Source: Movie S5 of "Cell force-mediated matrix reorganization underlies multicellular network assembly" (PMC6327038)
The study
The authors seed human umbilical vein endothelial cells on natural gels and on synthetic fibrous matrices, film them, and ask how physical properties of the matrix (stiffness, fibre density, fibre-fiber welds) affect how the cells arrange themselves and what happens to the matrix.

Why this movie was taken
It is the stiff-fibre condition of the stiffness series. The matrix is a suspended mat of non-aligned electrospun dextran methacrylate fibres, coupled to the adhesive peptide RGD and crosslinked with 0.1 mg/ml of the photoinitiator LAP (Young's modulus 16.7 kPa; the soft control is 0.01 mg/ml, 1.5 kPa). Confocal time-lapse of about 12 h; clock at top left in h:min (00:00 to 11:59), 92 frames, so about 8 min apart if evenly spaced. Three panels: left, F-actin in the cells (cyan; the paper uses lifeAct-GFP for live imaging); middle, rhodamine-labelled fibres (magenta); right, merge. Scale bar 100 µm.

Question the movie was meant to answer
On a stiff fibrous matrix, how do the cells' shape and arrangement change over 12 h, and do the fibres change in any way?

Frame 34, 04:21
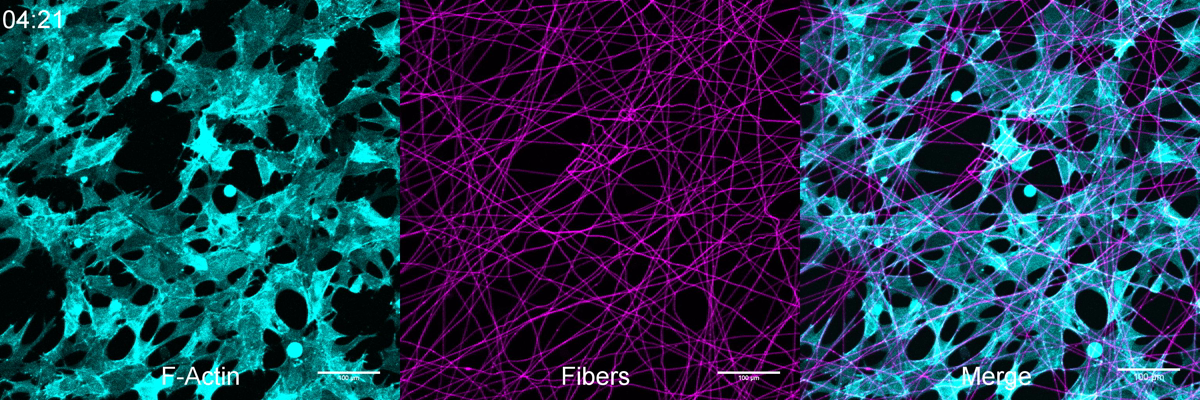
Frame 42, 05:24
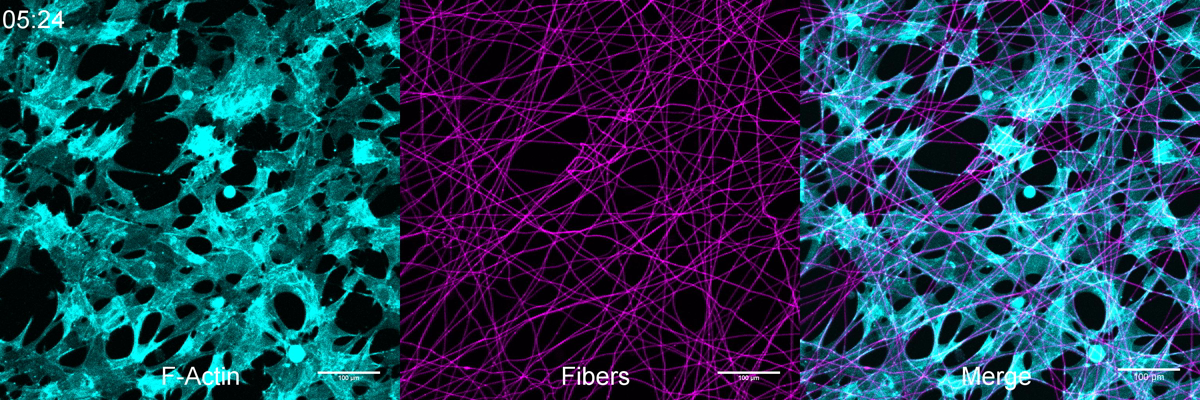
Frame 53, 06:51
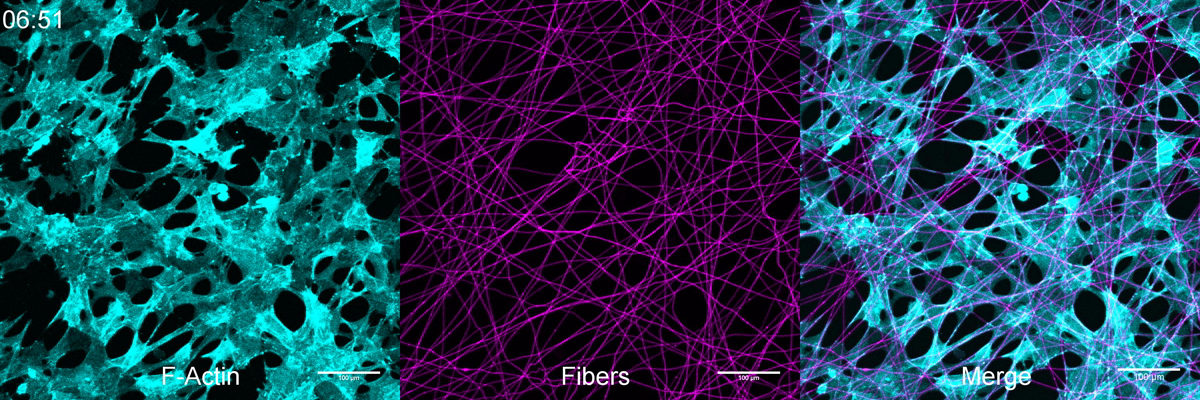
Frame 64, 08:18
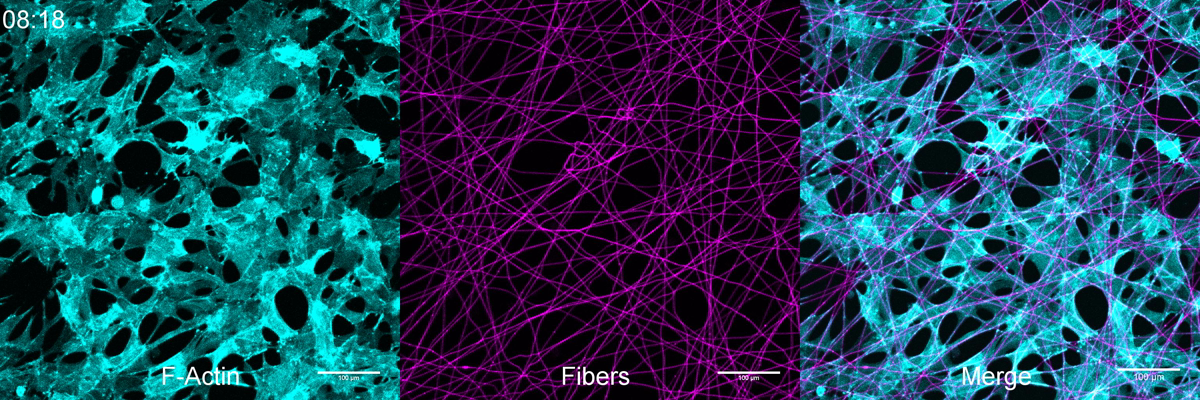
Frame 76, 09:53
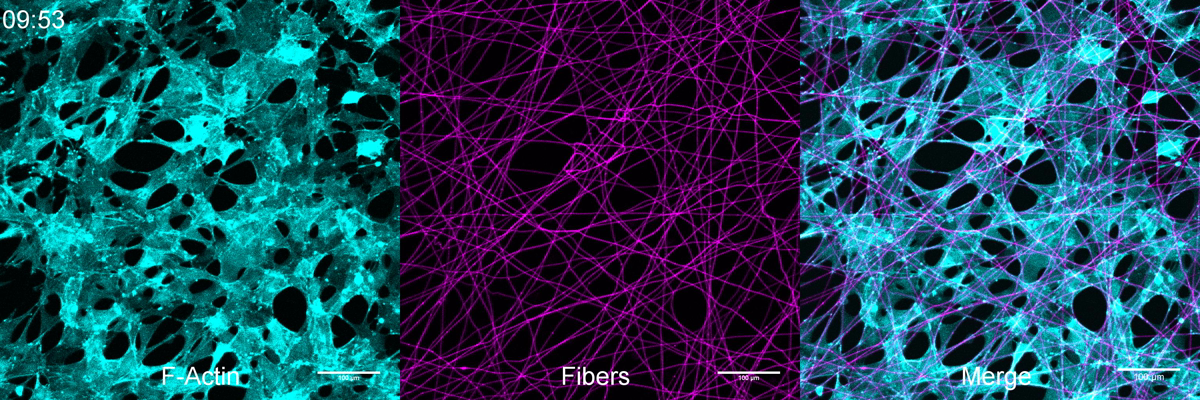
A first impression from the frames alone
One crossing line is reused for about eight hours by successive cell processes. Frames: a short process pokes from the left border at about 04:05 and lengthens along a slightly sloping line by 05:08-05:48. A thin border then occupies nearly the same line from about 06:27 to 07:46. It breaks around 08:00, a strand respans there by about 09:00, breaks at 10:16 and is back one frame later. The notes describe only the late break and reform; the early process seems to follow the same path. Inference: one persistent fibre, or a deposited trail of membrane or cell-made matrix, acts as a structural memory that guides repair after the cytoplasm is lost. Reformation within about 8 min suggests regrowth or rejoining on an existing track rather than a new search. A strand that never fully broke but left the focal plane is also possible.

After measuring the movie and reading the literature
Cells repeatedly reuse a visible matrix fibre
The line that blood-vessel cells keep crossing, losing and crossing again is one electrospun fibre of the mat, visible in the fibre picture from the first frame, so ordinary guidance along an existing fibre is enough to explain the shared path.

What cannot be tested comes first: no frame removes the fibre, its RGD or any deposit, so the movie shows where cell strands lie, not what guides them.

The first reader saw a cell process cross a hole in the endothelial sheet, disappear and return on what looked like one line, and proposed a persistent fibre or a deposited trail acting as a memory. The observation holds, and the plain half of the interpretation, a persistent fibre, is right.

The line is a fibre of the mat, dim but present in the first frame, the last frame and the time average, and still there when actin is absent. Strands found from the actin channel alone fell within 1.5 px of a fibre in 97.5% of 926 pixels, against 2-5% when the fibre map was shifted. The exceptions, frames 64 and 68, contain a thread that visibly hangs free, so the test could have failed. Cell cover went from none at frame 22 to full at 39, half at 49, full at 54-61, 0.31 at 64-68, full at 72, half at 79 and full from 81. The late losses are thus partial.

Two details change the story. The curved border around 06:27-07:46 is a sheet edge pinned to the fibre, which bows a few micrometres and straightens after the break. The one-frame break and reform at 10:16 is loss and return of one arm beside a remaining stump. Maximum projection makes a simple focus loss unlikely.

The path choice is usual here: 46 of 47 sampled thin processes over holes lie on fibres in this movie, and 122 of 128 and 182 of 206 in the soft-mat movies, which share one field. Off-fibre processes exist. An unguided search for fibres covered, bared and covered again ranked this strand first. By eye, two of two soft-mat candidates in S3 and another stiff-mat fibre show it; one S4 candidate does not convince.

The source paper attributes directional extension to contact guidance. The nearest paper opened describes extension and retraction cycles on suspended fibres; what differs here is only the setting, a sheet over a hole. Footprint memory is published for other cells, and a bright dot does stay on the bare fibre, but nothing shows that it guides the return.

Rating: real, ordinary, low interest. The leftover question needs first-visit and return speeds on many isolated fibres, with fibronectin and membrane stains.

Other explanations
1. Deposited membrane or cell-made matrix as the guide ('structural memory'). For: an actin-bright dot stays on the bare fibre at frames 64-66 and a later arm reaches it; a cell had already been on the left part in frames 1-20, so a trail could have been laid; the paper reports secreted fibronectin on fibres, at dense nodes (Fig S5 caption). Against: the same path is marked by a fibre present at frame 1, so nothing more is needed. No stain, so untested: about 0.06 as an added influence.
2. Strand continuous but out of focus. Against: images are maximum projections unless otherwise stated; the fibre keeps its contrast in the break frames; stumps and sheet recoil are seen. A film too thin or too poor in lifeAct to show stays possible, about 0.1; it would affect the word 'break', not the path.
3. Several lines mistaken for one. Against: blind and tracked tests: below 0.02.
4. Bleed-through or drift. Against: checks: below 0.02.
5. Faster regrowth on a used track. The arm back at frame 80 is quick compared with frames 31-39, but the edges differ and there is one example: cannot tell.

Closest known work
Nearest opened: PMC9982589 (keyword passages): cells on suspended fibres make protrusion cycles, extending along a fibre to a maximum and retracting, and migrate by stick-slip. Same: repeated extension and retraction on a suspended fibre. Left as different: an endothelial sheet over a hole re-covering one fibre from both sides; that is a change of setting, not a new principle.
PMC6327038 (source; opened): same data; contact guidance stated; single-fibre episode not described.
PMC4686943 (passages): lymphatic endothelial cells and HUVECs grow out along fibronectin fibres; fibres lie on silicone and no break and respan is shown.
PMC6414652 (passages): same laboratory; stretch and recoil of deformable fibre mats on adhesion failure. Resembles the bow and straightening; no slingshot migration here.
PMC8257581 (passages): MDCK cells leave fibronectin and laminin footprints that guide later motion; the reader's memory idea, unstained here.
PMC10431708 (abstract only): fibroblast membrane tracks guide cancer cells.

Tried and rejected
A column-wise peak finder jumped to a neighbouring fibre at y about 186 and was replaced by a continuity tracker; that has a few bad points near crossings (contrast to -35; 99.4% above the floor). Because the tracker searches near the fibre it could favour a match, so a blind strand search was added. Random whole-frame shifts give a high null in this dense mat (51%) and the 8 px shift 29%, so movie-wide enrichment is real but the local test is stronger. A lax on-off search returned over 100 regions and was discarded for the isolated-fibre search. By eye, the hole to the right gave no clean reuse cycle, and the S4 candidate viewed was not convincing. First-visit against return speed was not used: different edges, one case.

